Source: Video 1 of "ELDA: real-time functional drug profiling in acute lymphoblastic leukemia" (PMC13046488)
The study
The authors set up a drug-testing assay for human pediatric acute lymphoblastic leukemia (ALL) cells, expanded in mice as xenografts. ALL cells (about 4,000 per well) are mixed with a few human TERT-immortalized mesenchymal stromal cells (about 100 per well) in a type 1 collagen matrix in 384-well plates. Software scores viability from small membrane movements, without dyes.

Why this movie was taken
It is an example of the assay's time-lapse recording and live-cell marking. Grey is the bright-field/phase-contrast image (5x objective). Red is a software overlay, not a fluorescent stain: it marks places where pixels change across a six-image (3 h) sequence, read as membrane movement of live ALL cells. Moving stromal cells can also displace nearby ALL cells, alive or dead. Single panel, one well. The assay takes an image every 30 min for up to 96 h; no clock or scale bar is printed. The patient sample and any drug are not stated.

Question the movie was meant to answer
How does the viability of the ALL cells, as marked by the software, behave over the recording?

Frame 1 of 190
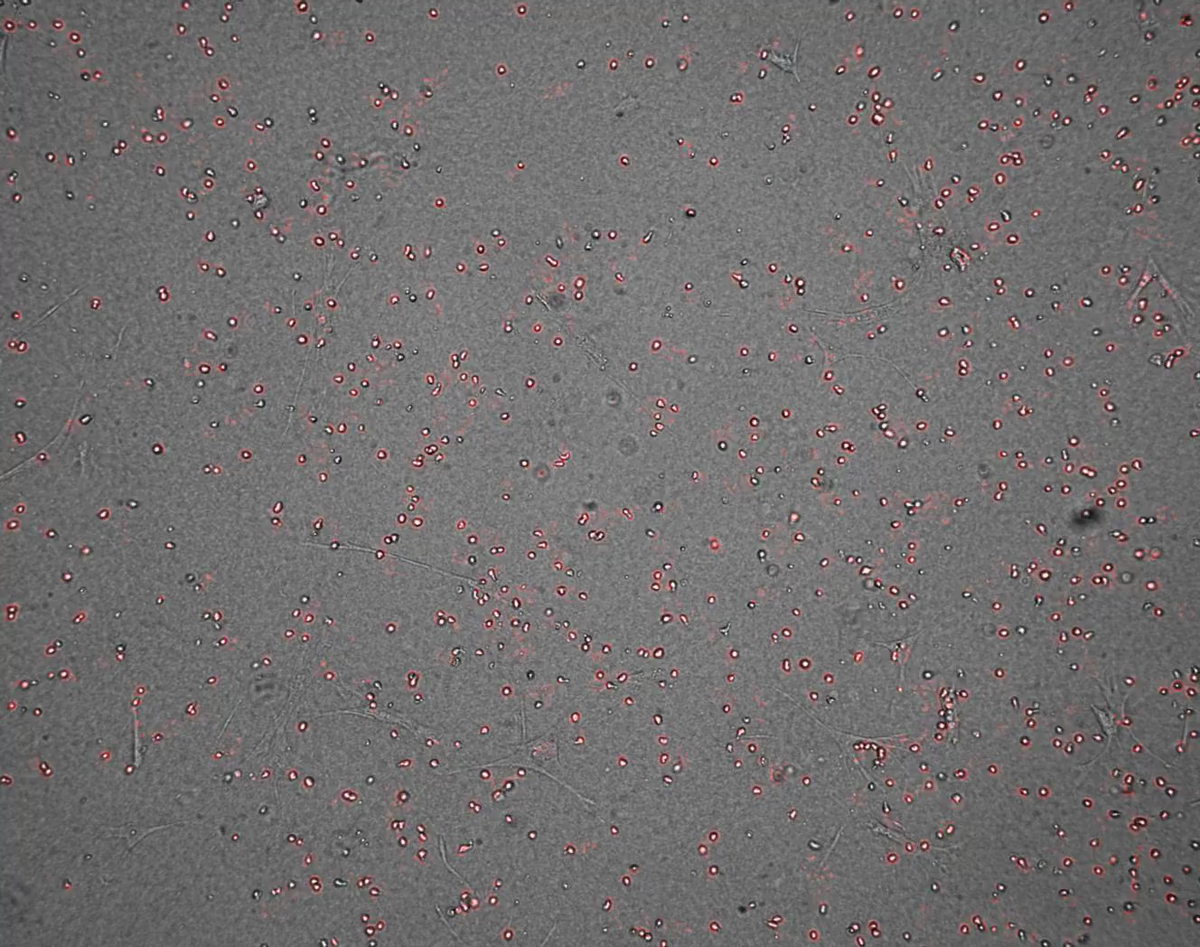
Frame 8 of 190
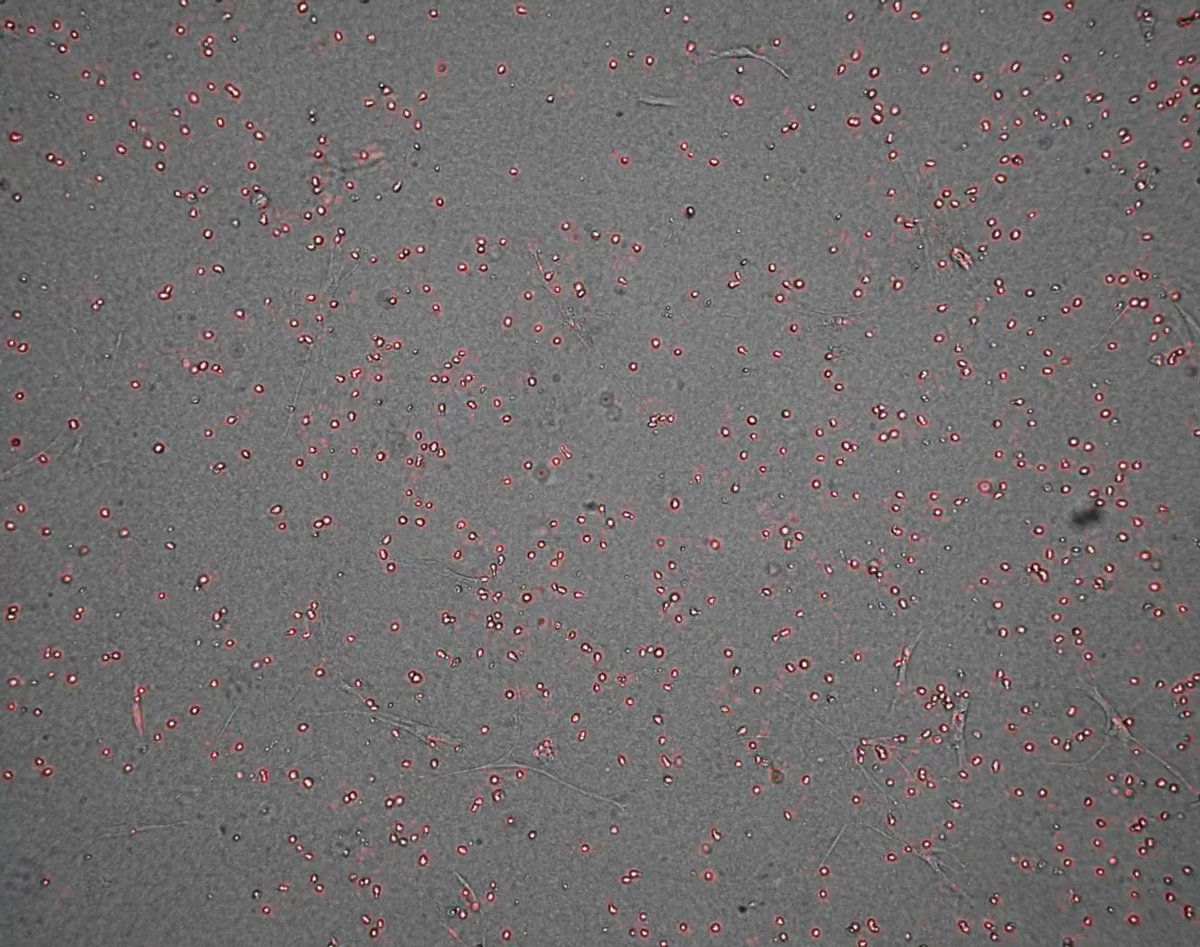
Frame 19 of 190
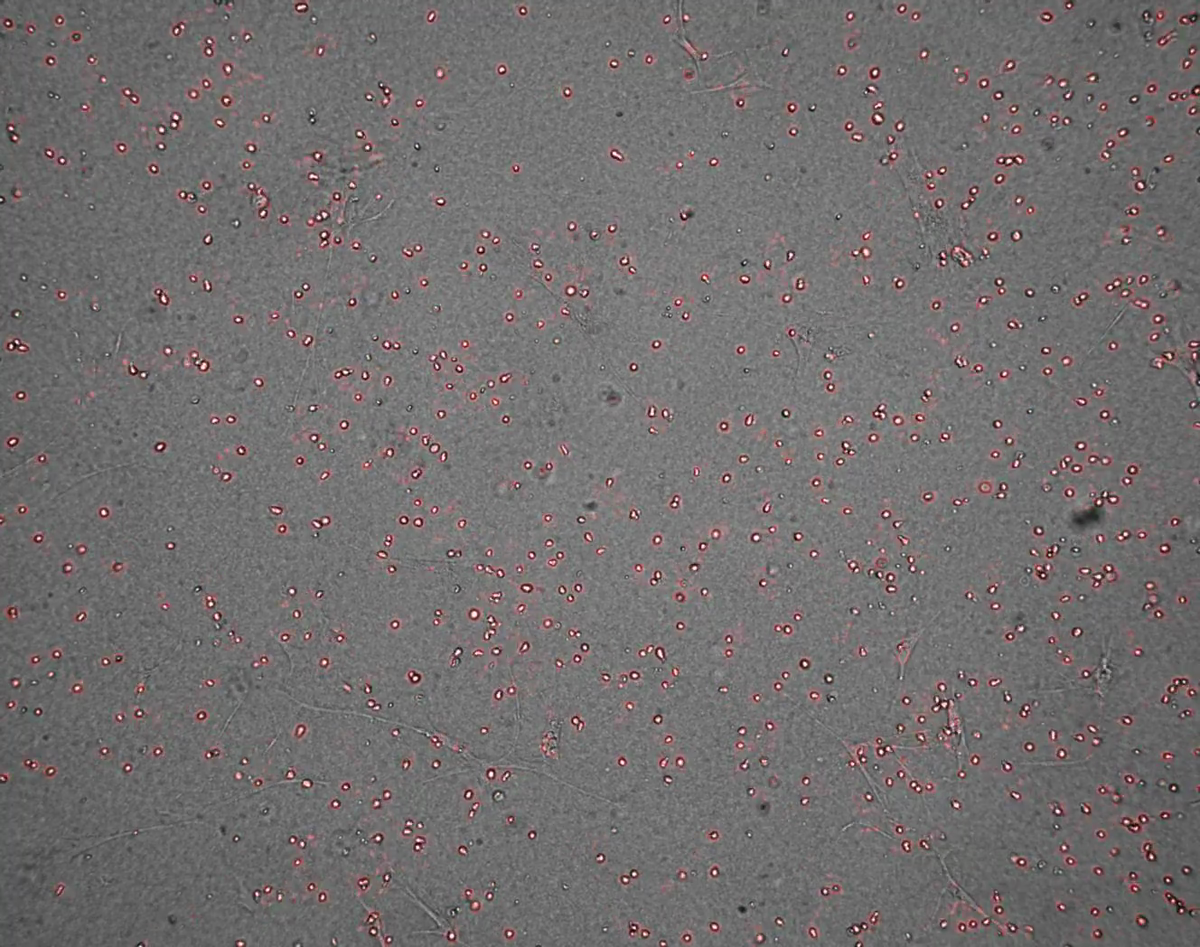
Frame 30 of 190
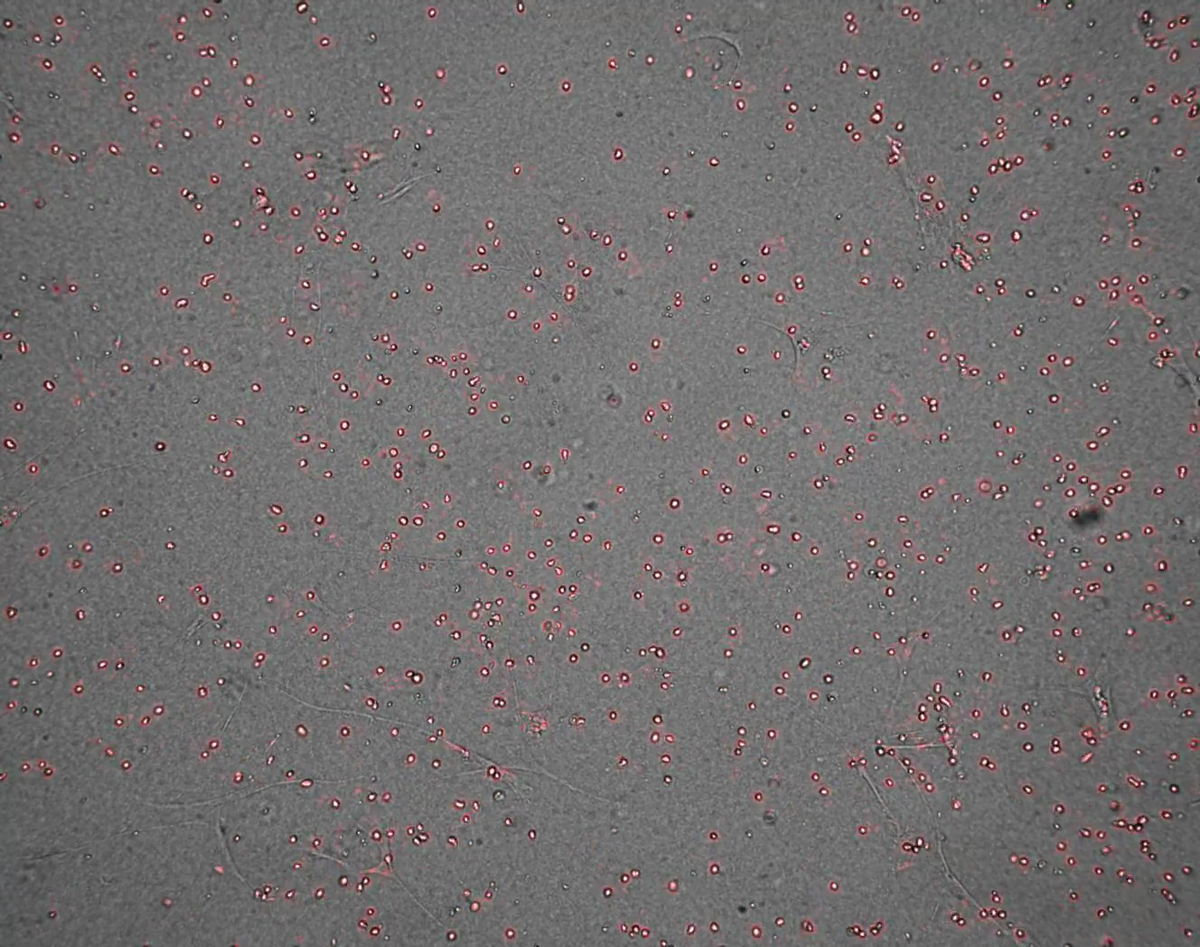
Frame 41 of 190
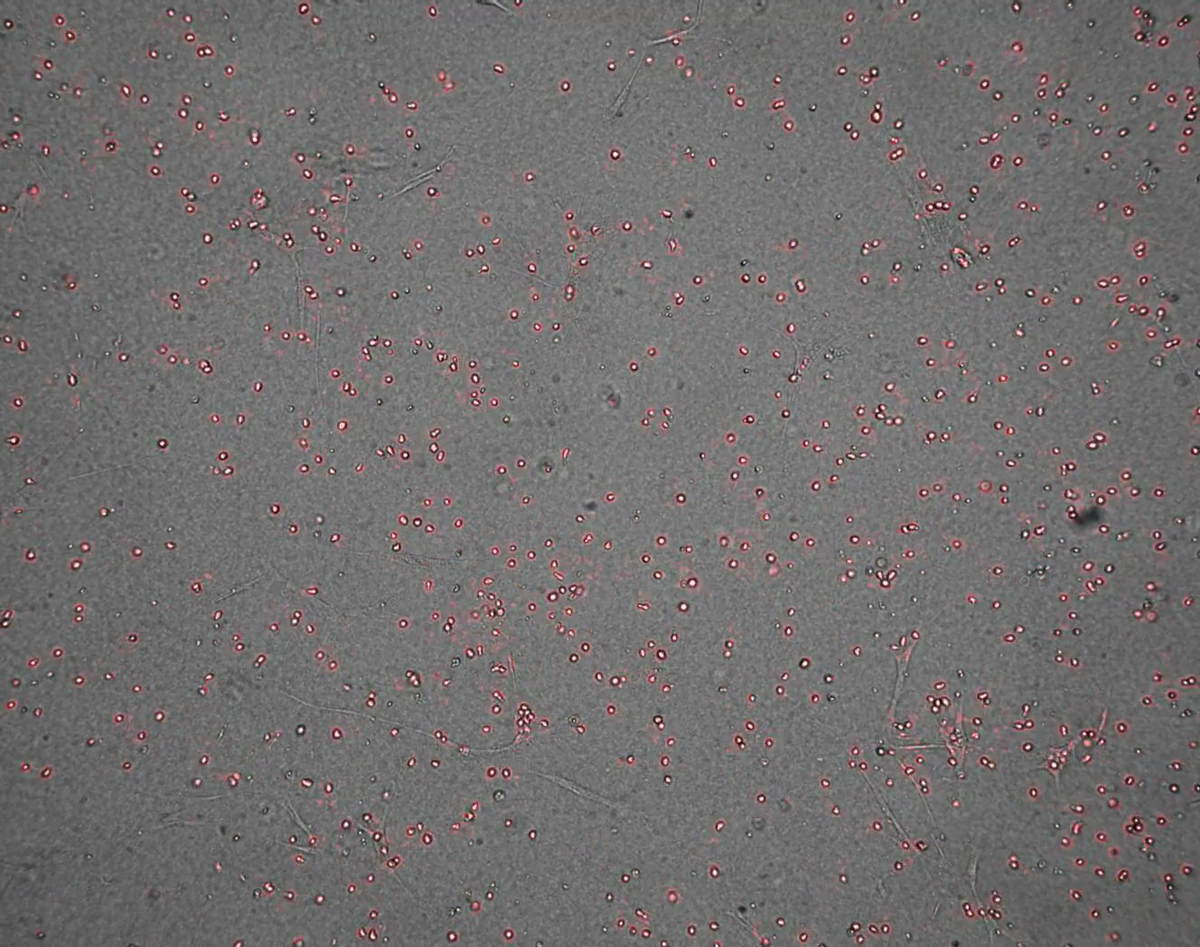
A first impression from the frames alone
Many of the lost active blasts leave no unmarked body behind. My counts give marked bodies falling from about 640 to 340, while all detected bodies fall from about 760 to 590. By subtraction, unmarked bodies rise only from about 120 to 250. So roughly 300 active blasts are lost but only about 130 quiet bodies are gained, and more than half of the lost cells have no visible corpse. They may fragment below detection, leave the focal plane, or be cleared. Mesenchymal stromal cells can take up apoptotic cells in other work, so clearance by the stroma is a possible but unproven guess. If bodies disappear, a marked/all ratio understates the true loss.

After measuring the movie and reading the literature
Missing leukemia cells are mostly dim bodies
Leukemia cells that stop moving seldom vanish from this movie: many dim or shrink in place, so a strict count misses them, while a sensitive count finds nearly as many bodies at the end (933) as at the start (926).

The first reader saw about 300 active blasts lost but only about 130 quiet bodies gained, and suggested that more than half leave no corpse. I recover those numbers when only strongly refractile bodies are counted: all bodies 748 to 556, marked 670 to 380, unmarked 79 to 176. Including dim bodies, the total is flat, 926 to 933: marked fall by 267, unmarked rise by 274. The refutation the reader named, a late count that misses small or dim bodies, is what happens.

The dim bodies are real. They stay in place 86-94% of the time against 3-4% at shifted positions, and the strict setting misses pasted dim bodies that the sensitive one finds. Channel, merging and quadrant checks agree.

What remains untested comes first among the limits. There is no z-stack, blast label or death dye. The balance is net, so division or fragments could hide some losses, and at the lowest threshold there is even a surplus (978 to 1026).

Single cells explain much of the deficit, not all of it. Of 282 tracks that lose the mark, 249 end dimmer and 143 cross below the strict cutoff, while 110 stay above it. Bodies that never change state dim by only 5-10%. Because these tracks were chosen for remaining visible, I also took 708 observations of bright, nearly still marked bodies without regard to their future. Fifteen hours later 81 sites were empty; in all 24 that I viewed, the cell appeared to move away as a visible body. Of 144 that had become unmarked, 53 were at or below the strict cutoff. Against my reading, 46 tracks that lost the mark ended early, and 10 of those sites were empty and 18 very faint. So a minority may dissolve or leave.

All three other movies show the strict-count deficit; 2-7% net loss remains there at the sensitive setting. Video 4, with damaged stroma, shows it too, so stromal clearance is not needed. I saw no clear engulfment in 36 endings.

The paper describes dead cells as motionless and unmarked, and Figure 1C shows small unmarked bodies. Its viability is marked area over the well's own start, so the feared ratio bias does not touch the main readout. Stromal uptake of dying neutrophils is known (PMC10349065), but these counts do not call for it. This is best read as a counting artefact.

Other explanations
1) Stromal clearance as the main cause (about 3%): no clear engulfment in 36 inspected track endings or 24 emptied sites; no label, so rare uptake is untested. Video 4 shows the same strict-count deficit with few intact spindle cells at the end (the paper says bortezomib harms stroma).
2) Leaving the focal plane as the main cause (about 4%): about six of 36 endings blur or darken, so it occurs; 591 endings against 597 beginnings show no net sink. No z-stack.
3) Fragmentation or lysis below detection as the main cause (about 5%): some bodies turn lumpy; 28 of 46 early-ended converted tracks fall to LoG<=30 or empty. Real for a minority, and fragments could hide losses, though merging within 8-12 px does not reopen a deficit.
4) Drift, repeats, overlay interference or noise: tested and not the cause.

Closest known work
PMC13046488 (source, opened): nearest. Same movies; dead cells remain as unmarked bodies (Fig 1B-C). No body budget or brightness tracking.
PMC10563152 (opened, passages): label-free time-lapse detection of apoptotic bodies in nanowells; cites shrinkage and blebbing as known features of programmed death. Differs in cells and method.
PMC10349065 (opened, passages): bone marrow stromal cells, human included, take up end-stage neutrophils. Makes clearance possible in principle; different target cell.
PMC8689514 (search abstract only): yeast shrink upon death.
Left as new: only a technical caution about counting thresholds in these movies.

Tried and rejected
Full start-to-end tracking: only 236 of 659 initially marked tracks reach frame 186 because motile blasts break the linker. Track endings as disappearances: rejected, mostly motile cells. My own stronger wording that lost cells in general fall below the strict cutoff: narrowed after 143 of 282 and 53 of 144 did. Site tests in Videos 2-4 from frame 9 to 184 leave 148 of 647, 131 of 507 and 98 of 577 sites empty; from frame 64 only 27 of 337, 19 of 216 and 6 of 112. Early motility probably explains the first set, but this was not tested. A check printed nothing and was rerun as a check.

